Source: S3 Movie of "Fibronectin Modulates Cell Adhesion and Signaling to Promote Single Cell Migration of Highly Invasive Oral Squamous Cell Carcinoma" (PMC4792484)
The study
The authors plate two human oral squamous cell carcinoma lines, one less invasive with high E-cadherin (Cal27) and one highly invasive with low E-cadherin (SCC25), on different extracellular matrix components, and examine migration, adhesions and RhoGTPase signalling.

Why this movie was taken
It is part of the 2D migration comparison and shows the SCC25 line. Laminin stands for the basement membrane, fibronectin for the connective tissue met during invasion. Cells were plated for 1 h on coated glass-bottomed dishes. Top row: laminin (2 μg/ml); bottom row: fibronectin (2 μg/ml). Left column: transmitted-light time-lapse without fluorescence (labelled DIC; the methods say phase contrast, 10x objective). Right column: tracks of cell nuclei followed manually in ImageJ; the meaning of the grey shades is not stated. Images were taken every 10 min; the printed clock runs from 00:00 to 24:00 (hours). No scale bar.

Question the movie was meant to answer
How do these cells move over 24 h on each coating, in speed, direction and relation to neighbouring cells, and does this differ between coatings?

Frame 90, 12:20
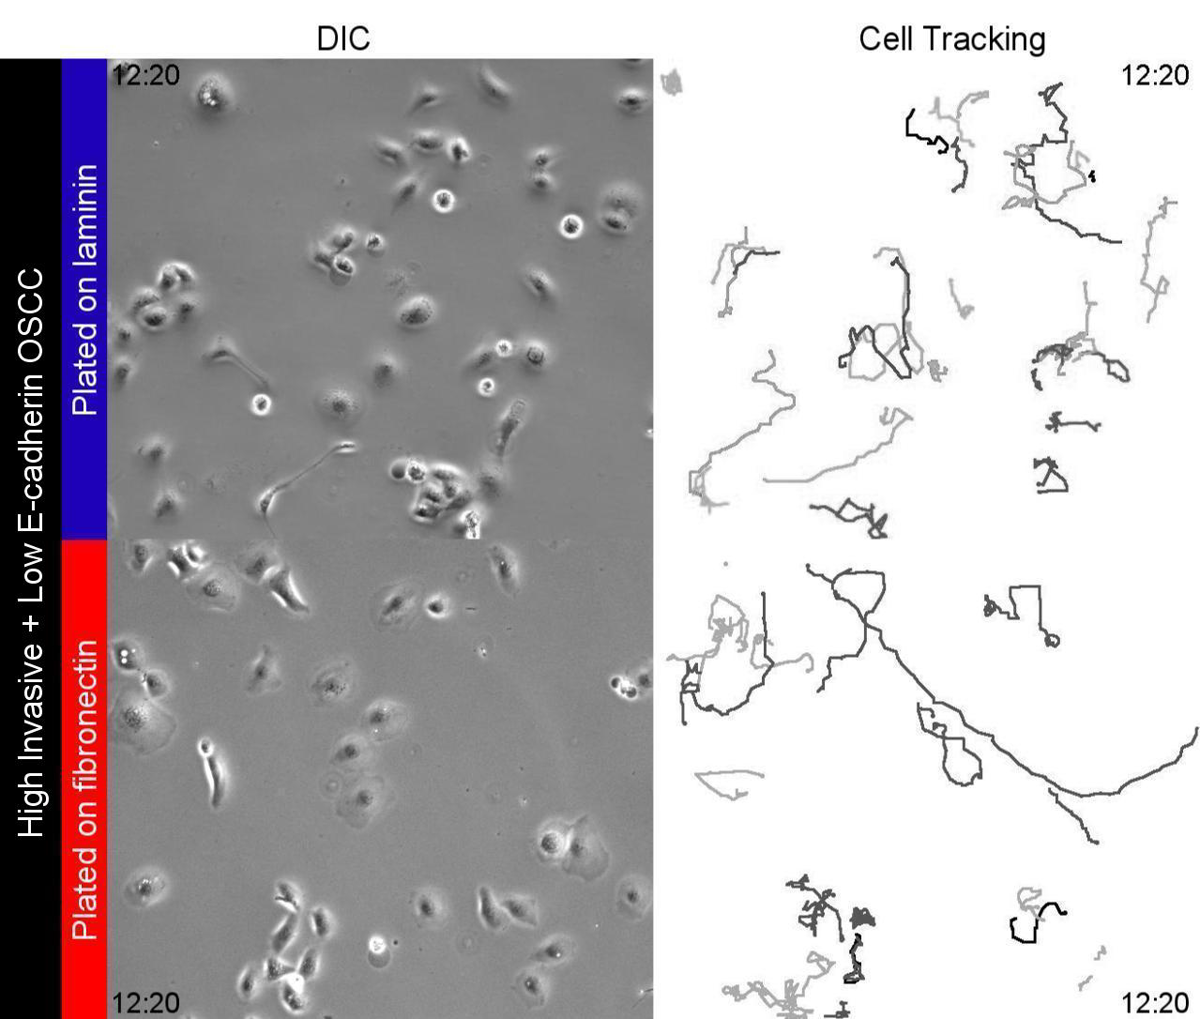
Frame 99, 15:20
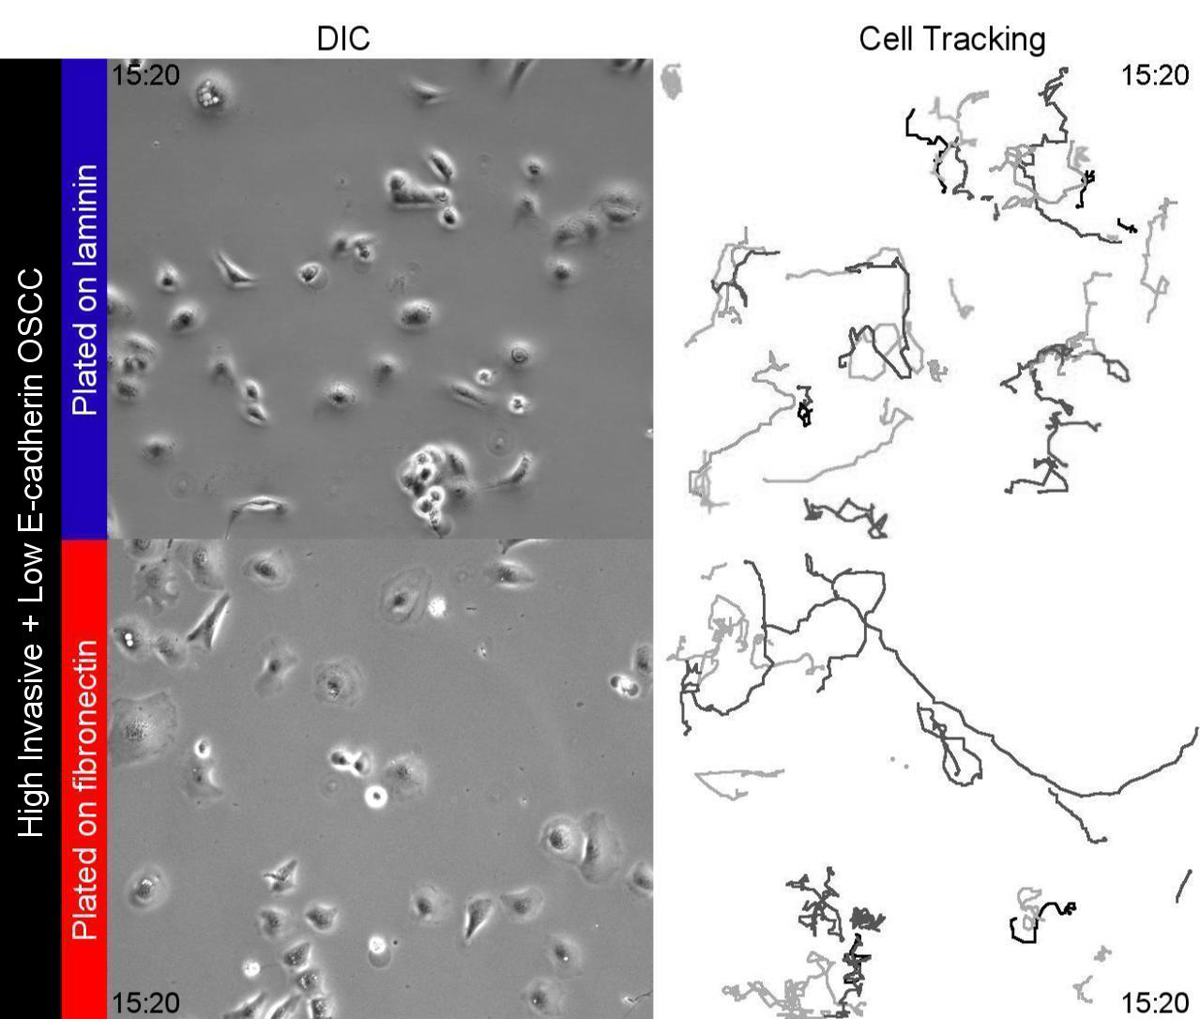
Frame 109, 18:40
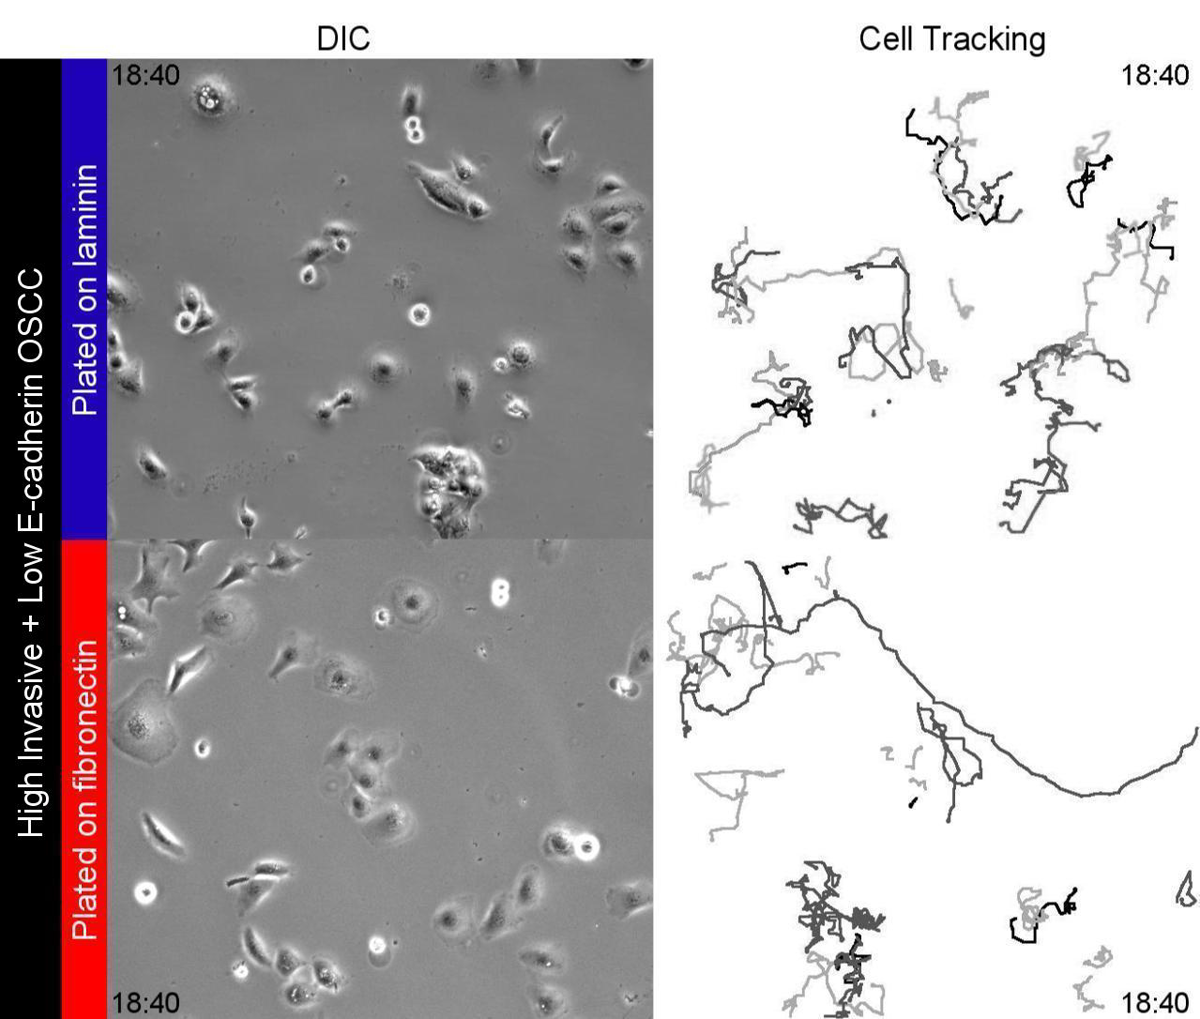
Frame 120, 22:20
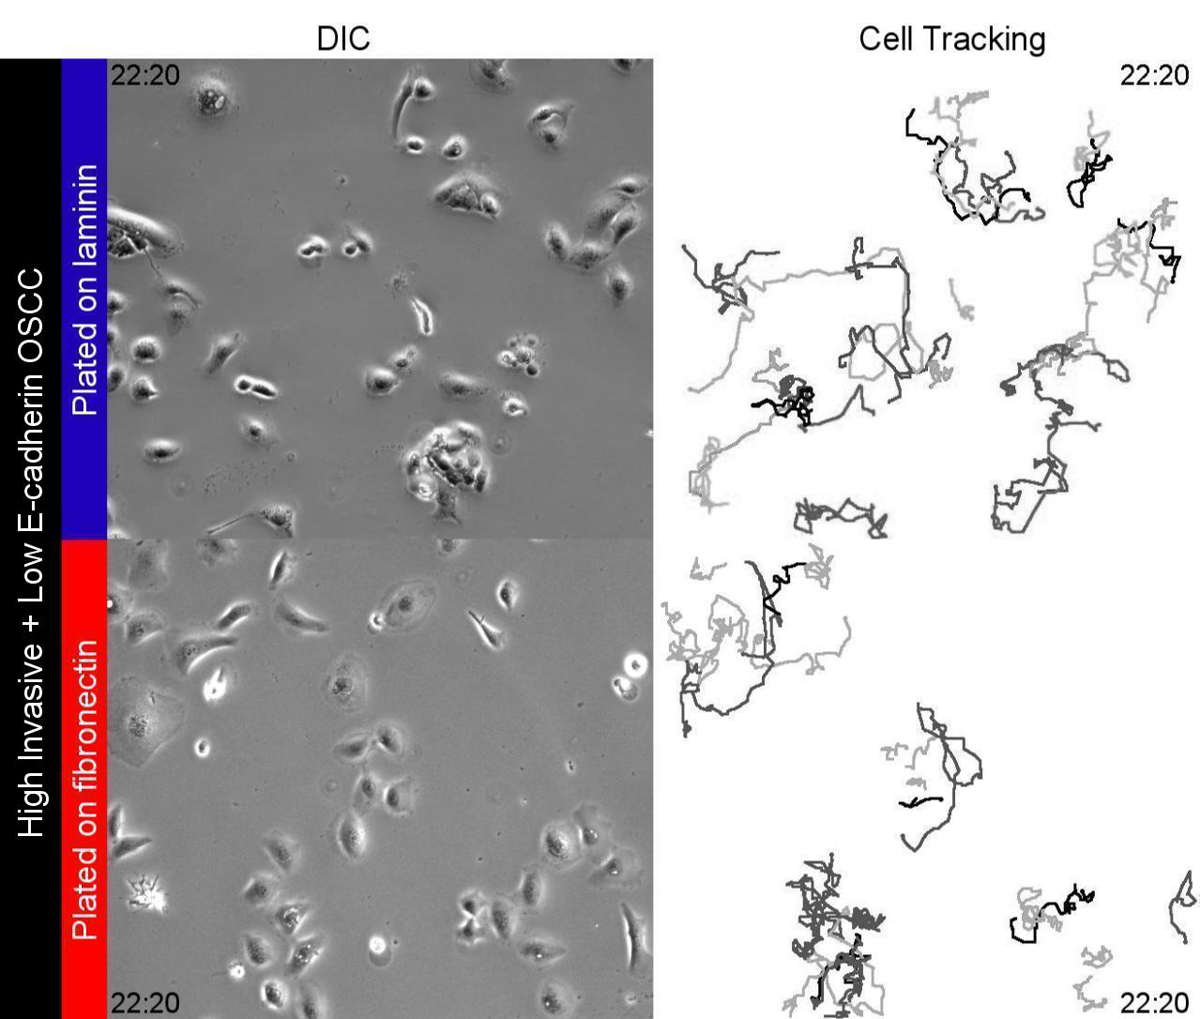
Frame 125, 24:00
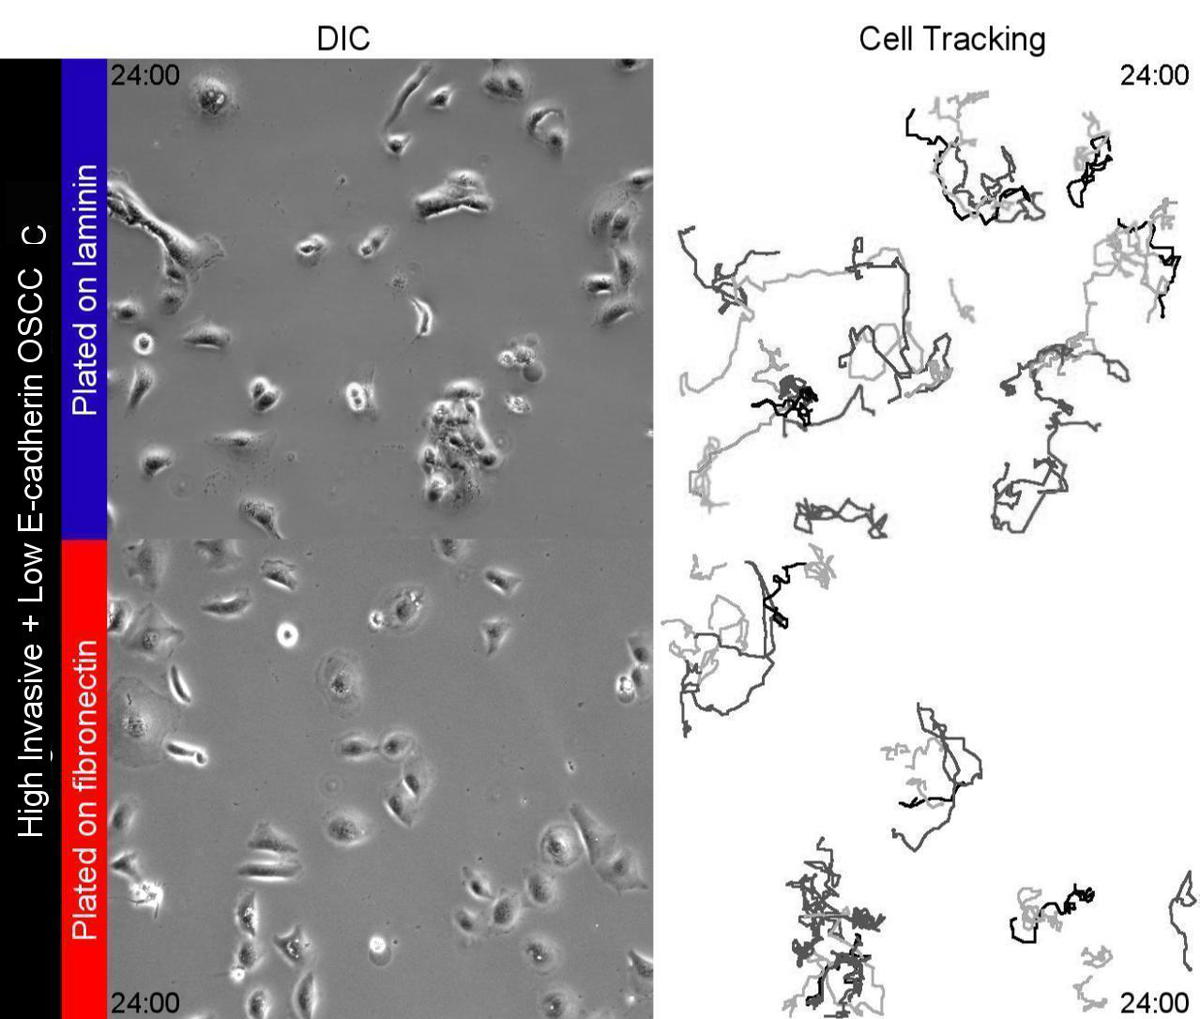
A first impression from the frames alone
A bright sphere shrinks, reappears on the other side of its spread neighbour and stays attached: possible clearance of a dead cell by a carcinoma cell. Seen: a small spread cell contracts by 12:00 and is a very bright sphere from 13:20 to 16:40, without dividing in the sampled frames, pressed against one flank of a spread cell. At 18:00 the large sphere is gone. A much smaller bright body sits at the opposite flank of the same cell and stays attached there through 24:00. The host widens its lamella meanwhile and carries bright granules at 24:00. Established: epithelial cells can engulf or carry apoptotic neighbours. Inference: the host moved a shrunken corpse over or under itself, or ingested part of it. The notes do not describe this. The small body could instead be unrelated debris that arrived as the sphere floated off.

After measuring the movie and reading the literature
A dying-looking cell changes sides of its neighbour
In one case, a cancer cell that had rounded up and was probably dying shifted within 20 minutes from one side of a flat neighbour to the other, collapsed there and stayed beside it for over six hours, with no sign of being eaten and no proof that the neighbour moved it.

What cannot be shown comes first. The crossing falls between two file frames, nothing marks death or membranes, and the test for physical attachment came out weak. This is one event.

A small SCC25 cell on fibronectin retracts beside a broadly spread neighbour, rounds by about 13:00 and stays a bright, undivided, shrinking sphere for four hours. Death is inferred. The neighbour's thin edge advances and, by 16:40, the sphere overlies it in projection.

Between 16:40 and 17:00 the sphere changes sides. It is 52 px away, at the opposite flank, with almost the same area (311 and 292 px), and the old position is empty; the neighbour's nucleus moves about 7 px the other way. Debris and another dead cell do not shift, so this is not stage drift or an edit. The first reader's samples missed that the body is full-sized for two frames on the new side; it turns granular and small there from 17:40. A sphere floating off while unrelated debris lands is therefore unlikely.

It then stays beside the neighbour to 24:00 and its area does not fall significantly (249 to 222 px, p = 0.075). Both drift the same way, but after detrending the shared movement is mostly not significant, so "stays beside" is seen and "attached" is not shown. Bright granules in the neighbour appear only in the last frame, without loss from the body, and are common in other living cells here. Ingestion is not supported.

What moved the sphere is untested. Edge contact just beforehand and a rearward direction fit a role for the neighbour, and beads on fibroblasts are carried at about 2.8 um/min (pixel size inferred). But such flow should not carry a cell-sized body past the nucleus; of two other corpses touched by cells in this field, none was carried across; and a rounded Cal27 cell relocated 26 px with no cell touching it. Passive relocation is about as likely. No second crossing was seen in two other movies, after viewing all 30 candidates, though neither repeats this line on fibronectin.

The paper's text, including the Discussion, describes no dying cell, and its figure for this experiment shows only speeds and tracks. Epithelial cells that push apoptotic bodies are known in zebrafish, and dead-cell uptake and cell-in-cell events are known in culture and oral cancer. What remains new is a single carcinoma example. The unpublished 16:50 frame, a membrane label and z-stacks would settle route and attachment.

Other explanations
1. Passive relocation by medium or vibration, with re-sticking next to the host. For: a rounded cell in Cal27 fibronectin moved 26 px without touching a spread cell; a rounded daughter changed sides of its sister in this movie at f114-115; 0 of 2 other touched corpses were carried. Against: debris and other spheres did not move in that interval, and the host edge had just arrived. Probability 0.45.
2. The sphere floated off and an unrelated particle landed. For: the crossing is not sampled. Against: same size at f103 and f104 (311, 292 px) and collapse seen in place at f106. Probability 0.05.
3. Engulfment or partial ingestion. For: a slight downward area trend (p = 0.075) and last-frame granules. Against: the trend is not significant; body lies beside the host outline; granules without loss from the body and common in other cells. Probability 0.04.
4. Live mitotic or rounded cell. Against: no division over about 4 h, shrinkage, then granular collapse. Probability 0.05.
5. Stage drift or splice. Excluded by 0.0 px registration of debris.
6. The later joint drift is independent, or simple contact nudging, not a tether. For: detrended tests mostly not significant; corpses B and C also shift when cells touch them. Against: the body moved 15 px while untouched corpse A stayed within about 1 px. Not resolved; nudging is enough.

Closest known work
Nearest opened: PMC13522565, zebrafish embryonic epithelium, citing Hoijman et al. 2021 (Nature, not opened): epithelial arms push apoptotic cells and disperse them. Same: a corpse may be displaced by an epithelial cell without being eaten. Differs: in vivo, labelled, many events, later engulfment. Left as new: only one unlabelled example, in a cultured oral carcinoma pair, of a corpse going to the opposite side of one cell, with the host's role untested.
PMC5299216 (opened): 1-um beads carried toward the nucleus on fibroblast lamellipodia at 46.6 nm/s. Same: rearward movement of a surface-bound object. Differs: far smaller, does not cross the cell.
PMC7864402 (opened): homotypic dead-cell uptake by normal tissue cells, beginning with attachment. Differs: engulfment shown by z-stack; no side change.
PMC9280122 (opened): review of cell-in-cell events in oral squamous carcinoma. Differs: internalised cells.
PMC10572403 and PMC4609350 (not opened; abstracts): cell-in-cell structures in oral and head-and-neck cancers.

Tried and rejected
- Tether test: raw position correlation looked strong but does not mostly survive detrending and circular shifts; the attachment claim was narrowed to adjacency.
- Nearest-neighbour linking of bright spheres gave many false jumps (divisions, clusters) and was not used for rates. The stricter search has the known event as positive control, but it fires falsely in crowded clusters, so 0 repeats is weak evidence there.
- Local-SD outline of the host merges with the corpse; lamella widening not claimed.
- Other corpses: A (untouched) moves about 1 px or less; B moves a few px as cells touch it at about f110-113; C stays within about 2 px beside a spread cell at f67-99, moves 5 px at f101 and 8 px at f125 when touched.
- Bright granules as a sign of ingestion: rejected, common in other cells.

